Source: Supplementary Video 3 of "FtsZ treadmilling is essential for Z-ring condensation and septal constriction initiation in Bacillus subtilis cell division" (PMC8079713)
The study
The authors film the cytoskeletal protein FtsZ, which assembles into a ring (Z-ring) at mid-cell, in living Bacillus subtilis, and ask what the movement of its filaments does at each stage of cell division.

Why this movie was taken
It illustrates the image processing for VerCINI, in which rod-shaped cells are held upright in agarose microholes so that the division site lies flat in the imaging plane. One untreated cell of strain SH130 (FtsZ-GFP expressed from the native locus; hag deleted, so no flagellar motility) is seen end-on; the authors class its ring as nascent. Grey level is FtsZ-GFP fluorescence. The same recording is shown three times: left, raw; middle, denoised and registered; right, after subtraction of a fitted model of the diffuse, out-of-focus cytoplasmic background. Ring-HiLO illumination, continuous 1 s exposures, 1 frame per second; printed clock 0 to 119 s. Scale bar 1 µm.

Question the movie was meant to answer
What does each processing step change in the image, and how is the FtsZ-GFP signal distributed around the cell circumference over two minutes?

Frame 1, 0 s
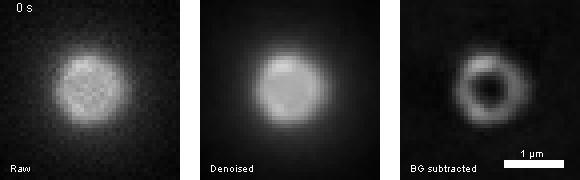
FtsZ, a tubulin relative, polymerises with GTP into short filaments that FtsA and SepF tether to the inner face of the membrane at mid-cell. Other work in B. subtilis shows that these filaments treadmill, gaining subunits at one end and losing them at the other, so a filament travels around the circumference while each subunit stays put. They gather into the Z-ring, which recruits the machinery that builds the septal wall. Much of the cell's FtsZ remains unassembled in the cytoplasm, exchanging with the filaments. With the cell upright, the whole circumference can be followed at once, so the movie can test whether filament patches move, grow or vanish.

At 0 s the raw signal fills the cell's cross-section almost as a disc, because diffuse FtsZ-GFP above, below and within the division plane adds to the filament signal. Denoising brings out a bright patch at the periphery, and removing the modelled cytoplasmic pool leaves a membrane-associated band roughly 1 µm across. Its dark centre therefore does not mean the cytoplasm lacks FtsZ. The band is closed but uneven: one arc is clearly brightest and another moderately bright, probably denser groups of filaments. The wide opening fits a nascent ring without obvious constriction; one frame cannot show treadmilling.

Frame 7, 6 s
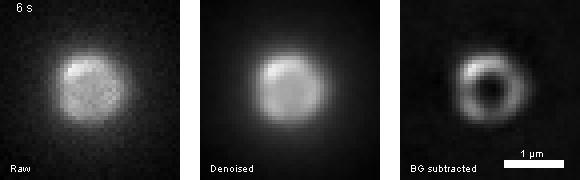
Filaments in the densest FtsZ patch are probably treadmilling around the division site. Over 6 s the patch's brightest part shifts along the membrane by about 0.13 µm, mostly after 3 s. That averages 20-25 nm/s, within the 15-50 nm/s reported for FtsZ filaments in other work (PMC11473364). The patch brightens throughout, so its leading edge advances further, by about 0.2 µm, while a dimmer tail of FtsZ remains along the arc it has left. The raw images show the same shift and brightening, so background subtraction did not create them. Probably more subunits or filaments are joining the leading side than are leaving the rear, though filaments bunching together or tilting into focus could also add brightness.

The second, fainter patch creeps about 0.1 µm the opposite way round, toward the first, while FtsZ thins behind it and a separate arc across the ring becomes more distinct. Opposed motion argues against the whole cell simply rotating and fits filaments of either polarity. The ring's diameter is unchanged, so the FtsZ is rearranging without visible constriction.

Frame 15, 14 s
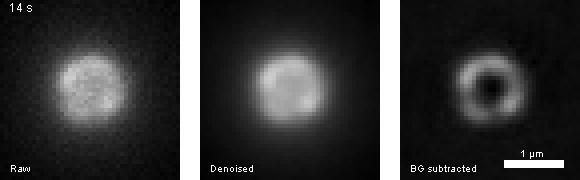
The dense FtsZ patch is losing filaments or spreading without disappearing, while filaments gather on the other side of the ring. The patch first keeps travelling the same way along the membrane at about 30 nm/s until roughly 10 s, then slows almost to a stop. Between 9 and 14 s it loses about a fifth of its brightness and lengthens, but a distinct maximum stays at its leading end, with a separate concentration in its trailing tail. Its subunits have probably returned to the cytoplasmic pool faster than new ones joined, or its filaments have partly dispersed.

Across the ring, the faint arc shifts only about 0.1 µm the opposite way round, by about 9 s, and then condenses largely in place into a compact patch by 13 s, also visible in the raw signal. Loss at its rear accompanies gain at its front, so it could be opposed treadmilling, but such a short shift fits local gathering as well. The fainter second patch has not kept approaching the first. Bleaching alone cannot brighten one side as the other dims; slight tilting could, but would not readily explain the travel. The ring's diameter is unchanged.

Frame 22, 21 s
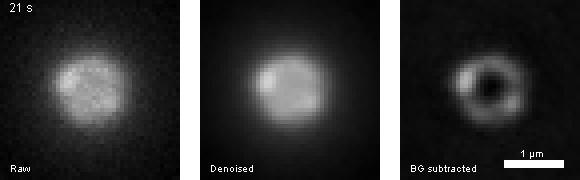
The dense FtsZ patch recovers and becomes compact again while the broad arc trailing behind it thins. Its leading-end maximum never vanishes: it is weakest at 15-16 s, sharpens by 18 s and keeps brightening to 21 s, when it is the brightest part of the ring in the raw signal too. The separate concentration in its tail fades over the same seconds. Filaments have probably bundled in the patch, or gained subunits from the cytoplasm, while those along the tail disassembled or were drawn in. GFP intensity alone cannot separate these routes.

The patch advances less than 0.1 µm, roughly 10-15 nm/s, in the same direction as before and away from the thinning tail, so most of its gain comes with little net travel. Such slow motion does not rule out treadmilling: unresolved filaments moving in opposite directions could cancel out. The patch across the ring also shifts only slightly, then fades modestly from about 20 s. Tilting could contribute to that late fading, but the dense patch was already brightening while the opposite one held. The ring's diameter is unchanged.

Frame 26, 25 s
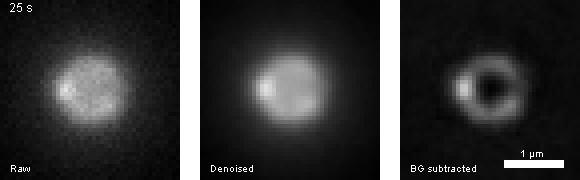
The filaments in the dense FtsZ patch now appear to be treadmilling together. After its slow advance to 21 s, the patch moves about 0.12 µm along the membrane in 4 s, roughly 30 nm/s. It continues away from the thinned arc and brightens to about 23 s, then stays bright and becomes more compact. The raw signal shows the same travel. A patch that moves without leaving a bright tail suggests that filaments of one polarity now dominate, with gain at the front roughly balancing loss at the rear, although sliding of a bundle cannot be excluded.

Across the ring, the other patch fades and spreads into the arc that lies ahead of the dense patch. That arc brightens modestly, while the membrane on the opposite flank of the fading patch dims to a weak gap. Its filaments have probably dispersed or shifted in the opposite sense to the dense patch, which whole-cell rotation would not produce. The ring's diameter is unchanged.

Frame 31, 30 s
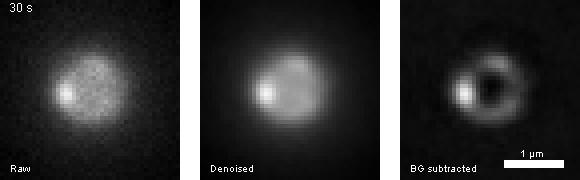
The dense FtsZ patch keeps travelling in the same direction while gaining signal, so more filaments or subunits are probably joining it than leaving. It advances about 0.1 µm in 5 s, mostly in the second half. That averages about 20 nm/s, slower than before but still compatible with treadmilling. It brightens from about 27 s, in the raw signal too, and bleaching could not cause this. Filaments ahead may be running into the patch and bundling, although the arc there shows no matching depletion.

Behind it, the membrane thins further, and the FtsZ left in the broad trailing arc condenses into a separate, weaker patch by 28 s. This patch barely moves, so local gathering of filaments, with loss at the arc's ends, is the likeliest cause. The patch across the ring continues to fade into an even arc, largely in place, which favours dispersal or disassembly over coherent travel. The ring's diameter is unchanged, so its growing unevenness reflects redistribution without visible constriction.

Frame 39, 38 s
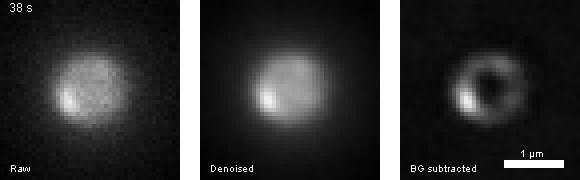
The dense FtsZ patch keeps travelling in the same direction, probably by treadmilling. It advances about 0.13 µm in 8 s, roughly 15-20 nm/s, mostly before 37 s, and the raw signal follows. It lengthens and dims slightly around 33-35 s, then becomes compact and bright again by 37-38 s, so its filaments may briefly have spread before regrouping, without a clear net gain.

The arc ahead, which showed no depletion at 30 s, now thins, leaving a weak concentration at its far end. Its filaments may be merging into the patch, but disassembly would look the same, especially as the patch does not grow much.

Behind the patch, the formerly sparse membrane regains a modest, even band while the weaker trailing patch fades. FtsZ has probably spread from either patch or reassembled from the cytoplasm; bleaching alone cannot refill this stretch. The ring's diameter is unchanged, so there is still no visible constriction.

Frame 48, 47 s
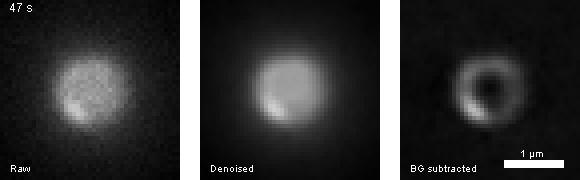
The dense FtsZ patch is losing filaments or spreading as it travels, while FtsZ evens out around the rest of the division site. The patch advances about 0.15 µm in 9 s, roughly 15-20 nm/s in the same direction, still consistent with treadmilling. It lengthens along the membrane by 40-41 s and ends about a quarter dimmer, in the raw signal too. Net gain at its front therefore no longer seems to match loss behind, although bleaching or slight defocus could contribute to the dimming.

Behind it, the membrane now carries a continuous, moderate band. The concentration far back along this arc stays distinct until about 42 s, then flattens into the band by 46-47 s, probably as its filaments disperse. The weak concentration ahead of the patch has also dissolved, and that flank is now faint but even. No new dense patch has formed to replace the fading one. The ring's diameter is unchanged.

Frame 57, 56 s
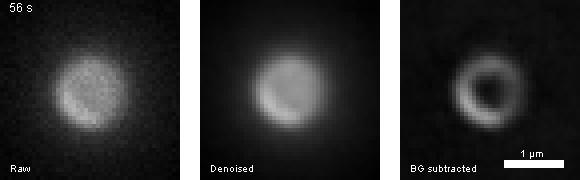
The dense FtsZ patch is coming apart along the membrane, its filaments probably spreading in both directions around the ring. It stays compact to about 50 s, then lengthens and loses its peak, and by 54-56 s it has become a long, moderately bright arc with weak concentrations near its two ends. The leading end advances about 0.25 µm in 9 s, again close to 30 nm/s. The rear also extends backward by a similar distance, mostly from 52 s. The raw signal shows the same elongation, and bleaching could not brighten membrane at both ends.

The simplest reading is a bundle of mixed polarity whose filaments treadmill apart. This weakens the 25 s suggestion that one polarity dominated. New assembly from the cytoplasm, or filaments arriving from the trailing band, could equally account for the rear extension. The rest of the ring changes little, and its diameter is unchanged, so FtsZ is redistributing without visible constriction.

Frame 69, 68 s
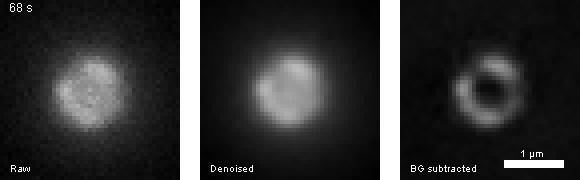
FtsZ is reorganising from one long arc into three separate patches. The arc first regains brightness, peaking around 60-62 s, so its dispersal was interrupted. It then dims between its ends from about 64 s, and by 68 s a compact patch remains at each end. The concentration at the rear end has shifted about 0.25 µm backward, against the dense patch's earlier travel. The first half comes by 60 s as the arc's rear brightens, and the rest as a steadier drift of 15-20 nm/s, compatible with treadmilling. The concentration at the leading end barely moves until the last 2 s. That contrast fits the splitting suggested at 56 s, although loss from the middle of the arc could produce much of the same pattern.

A third patch condenses across the ring from about 60 s, also in the raw signal, shifting up to 0.2 µm in the same backward sense before nearly stopping. The membrane behind it thins to a gap, so its filaments have probably gathered from the earlier even arc, perhaps with new assembly from the cytoplasm. Bleaching cannot explain this gain, nor whole-cell rotation the unequal movements. The ring's diameter is unchanged.

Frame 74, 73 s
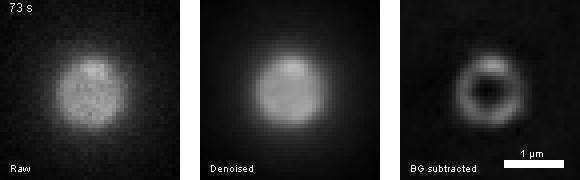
Filaments in one of the three FtsZ patches are now disassembling or dispersing, while the other two keep reorganising. The end-of-arc patch nearest the patch across the ring fades in place, mostly between 69 and 71 s, into a moderate, even band; the raw signal loses it too. Such quick loss is plausible because FtsZ exchanges with the cytoplasm within seconds in other studies, but filaments spreading sideways would look similar.

The patch at the arc's other end shifts about 0.2-0.3 µm away from it. That is roughly 40-60 nm/s, faster than earlier estimates, so treadmilling probably combines with loss at its rear. The patch across the ring becomes shorter and moves about 0.1 µm toward the fading one, as its far flank thins and the sparse membrane between them partly refills.

Both moving patches travel in the same rotational sense, but the stationary, fading patch argues against whole-cell rotation. The ring's diameter is unchanged.

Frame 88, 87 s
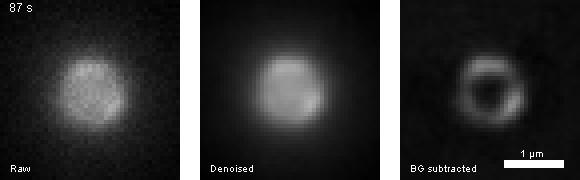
The FtsZ patch that had moved fastest before 73 s is now gathering filaments as it travels, and then it stalls. It advances about 0.2 µm in the same rotational sense by 80 s, again near 30 nm/s, and brightens into the densest part of the ring, in the raw signal too. The membrane it leaves gradually thins, so filaments have probably treadmilled forward and bundled, with subunits perhaps added from the cytoplasm. From about 82 s it stays bright but barely moves, although the sparse stretch ahead remains open; treadmilling within it could continue unresolved.

Meanwhile the other dense patch loses its peak from about 78 s and becomes a longer, even arc. Its centre shifts only about 0.1 µm in the same sense as its rear fades and its front extends, suggesting dispersal with slower net treadmilling. The two patches move at different times and by different amounts, which rigid cell rotation would not produce. The ring's diameter is unchanged.

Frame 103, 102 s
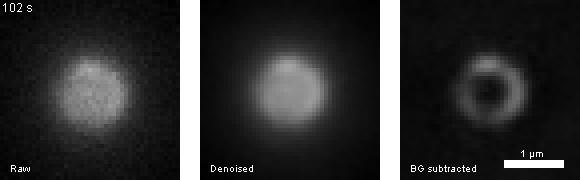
The dense FtsZ patch disperses forward into a long arc that closes the sparse stretch ahead. Its peak only creeps less than 0.1 µm in the same rotational sense by 98 s, so it barely leaves its 87 s position. It dims mainly between 92 and 97 s, in the raw signal too. The leading edge, however, extends at about 15-20 nm/s from 92 s while the rear moves little, consistent with filaments treadmilling forward out of the bundle and thinning it. New assembly from the cytoplasm could also help fill the gap; bleaching could add to the dimming but not to this filling.

The neighbouring arc, which had been dispersing, instead shortens into a compact patch by 100-102 s. It loses FtsZ from both ends and its peak shifts about 0.1 µm toward the advancing arc, in the opposite rotational sense, from about 94 s. Whole-cell rotation would not produce these opposed shifts; local bundling, loss at the ends or slow opposed treadmilling all could. A faint concentration also appears for a few seconds around 98-100 s on the sparse membrane across the ring from the long arc, probably local assembly or gathering. The ring's diameter is unchanged.

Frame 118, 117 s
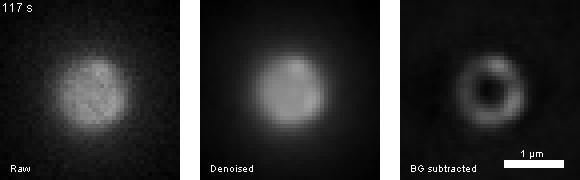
FtsZ has filled the stretch between the compact patch and the long arc, and that stretch has now split again into separate patches. From 102 to 107 s the compact patch spreads toward the arc and their join becomes the brightest membrane. The brightest point shifts more than 0.2 µm within about 3 s as the join fills and the old peak fades. That is too fast for travel at the usual 20-30 nm/s, so filament merging or new assembly probably dominates. From 110 s the peak moves back by roughly 0.1 µm, losing FtsZ on its arc-facing side, and by 115-117 s it narrows into a compact patch.

The arc's own maximum moves away from this patch by about 0.15-0.2 µm between 107 and 113 s, roughly 30 nm/s, against the arc's earlier advance; it brightens and then stalls. The membrane between them thins by 117 s, in the denoised signal too, so filaments have probably moved apart or disassembled there. A weaker, broad concentration farther along builds from about 114 s.

Across nearly two minutes, patches have repeatedly formed, moved and dissolved without a visible change in ring diameter, as expected of a nascent ring that redistributes FtsZ without constricting.

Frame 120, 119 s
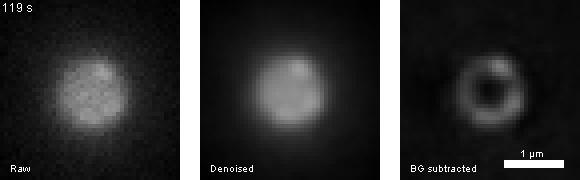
FtsZ keeps its separate patches and changes little in these last 2 s. The compact patch beside the thinned membrane keeps its width and brightness, in the raw signal too, so its filaments are neither clearly gathering nor dispersing. Its peak shifts less than 0.1 µm toward the neighbouring patch, too little over 2 s to establish treadmilling or a speed.

The neighbouring patch dims slightly, and the membrane between the two thins a little further, so their separation persists. The weaker concentration farther along is still broad but remains visible in all three seconds and brightens slightly, so it is probably a real gathering of filaments and not a flicker. The ring's diameter is unchanged, so the recording ends with FtsZ still unevenly distributed around the circumference and no visible constriction.

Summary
FtsZ polymerises with GTP into short membrane-tethered filaments that, in other work, treadmill and gather into the Z-ring that recruits septal wall synthesis. In this cell, the ring stays closed but uneven, and its filaments keep redistributing around the division site. One dense patch travels from the start until about 50 s in a single direction, covering roughly a third of the circumference at 10-30 nm/s. It dims and nearly stops around 10-16 s while another patch gathers opposite, then brightens again and moves on. It spreads into a long arc by 56 s, which splits by 68 s as a third patch condenses across the ring. One of the three patches fades by 73 s; the one at the arc's leading end moves on in the original direction, becomes the densest by 80 s, stalls, then disperses forward by about 100 s. Patches merge by 107 s and separate again by 117 s. Travel fits treadmilling; gathering and loss probably combine bundling, spreading and exchange with the cytoplasm. The ring's diameter stays near 0.85 µm.

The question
The movie answers this clearly for processing and for the distribution of FtsZ in this one cell. Raw frames show a noisy, nearly filled disc, because cytoplasmic FtsZ-GFP adds to the filament signal. Denoising makes patches easier to see but keeps the disc. Registration removes only a slow drift of about 0.06 µm over two minutes, too small to mimic the patch travel. Background subtraction exposes the membrane-associated ring (0 s), although its dark centre depends on the fitted model. FtsZ is uneven throughout: one dominant patch at 25 and 47 s, two main concentrations at 87 s, and two patches with a weaker, broad third at 119 s. Strong patches also appear in raw frames. Filament polarity and single-filament treadmilling are only partly addressed, because individual filaments are unresolved.

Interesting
First, the dense patch kept one rotational sense from 0 to about 50 s, then spread both ways; opposed movements elsewhere were fainter and mostly shorter than 0.2 µm. Filaments of one polarity may dominate for a while before a mixed bundle separates. I am fairly sure of the motion, unsure of the cause. Kymographs from many cells, with single-molecule tracking, could test it.

Second, the dense patches slowed or stalled (10-16 s, 82-87 s). The first moved on again; the second mostly spread forward. Opposing filaments may cancel net travel, or treadmilling may pause. I am fairly sure of the stalls. Sparse FtsZ labelling, or a mutant with reduced GTPase activity, could separate these.

Third, patches gained and lost FtsZ within seconds, sometimes nearly in place (9-13 s across the ring, 69-71 s). Subunit lifetimes near 8 s in other work (PMC11473364) make this plausible. Local assembly and disassembly may reshape the ring alongside treadmilling, perhaps influenced by bundling proteins; with purified proteins, ZapA ordered filaments without changing their speed (PMC6917738). I am fairly sure of the changes, less of the mechanism, since tilt could contribute. Photobleaching recovery, a second membrane label to control for tilt, and cells lacking ZapA or SepF could test this.

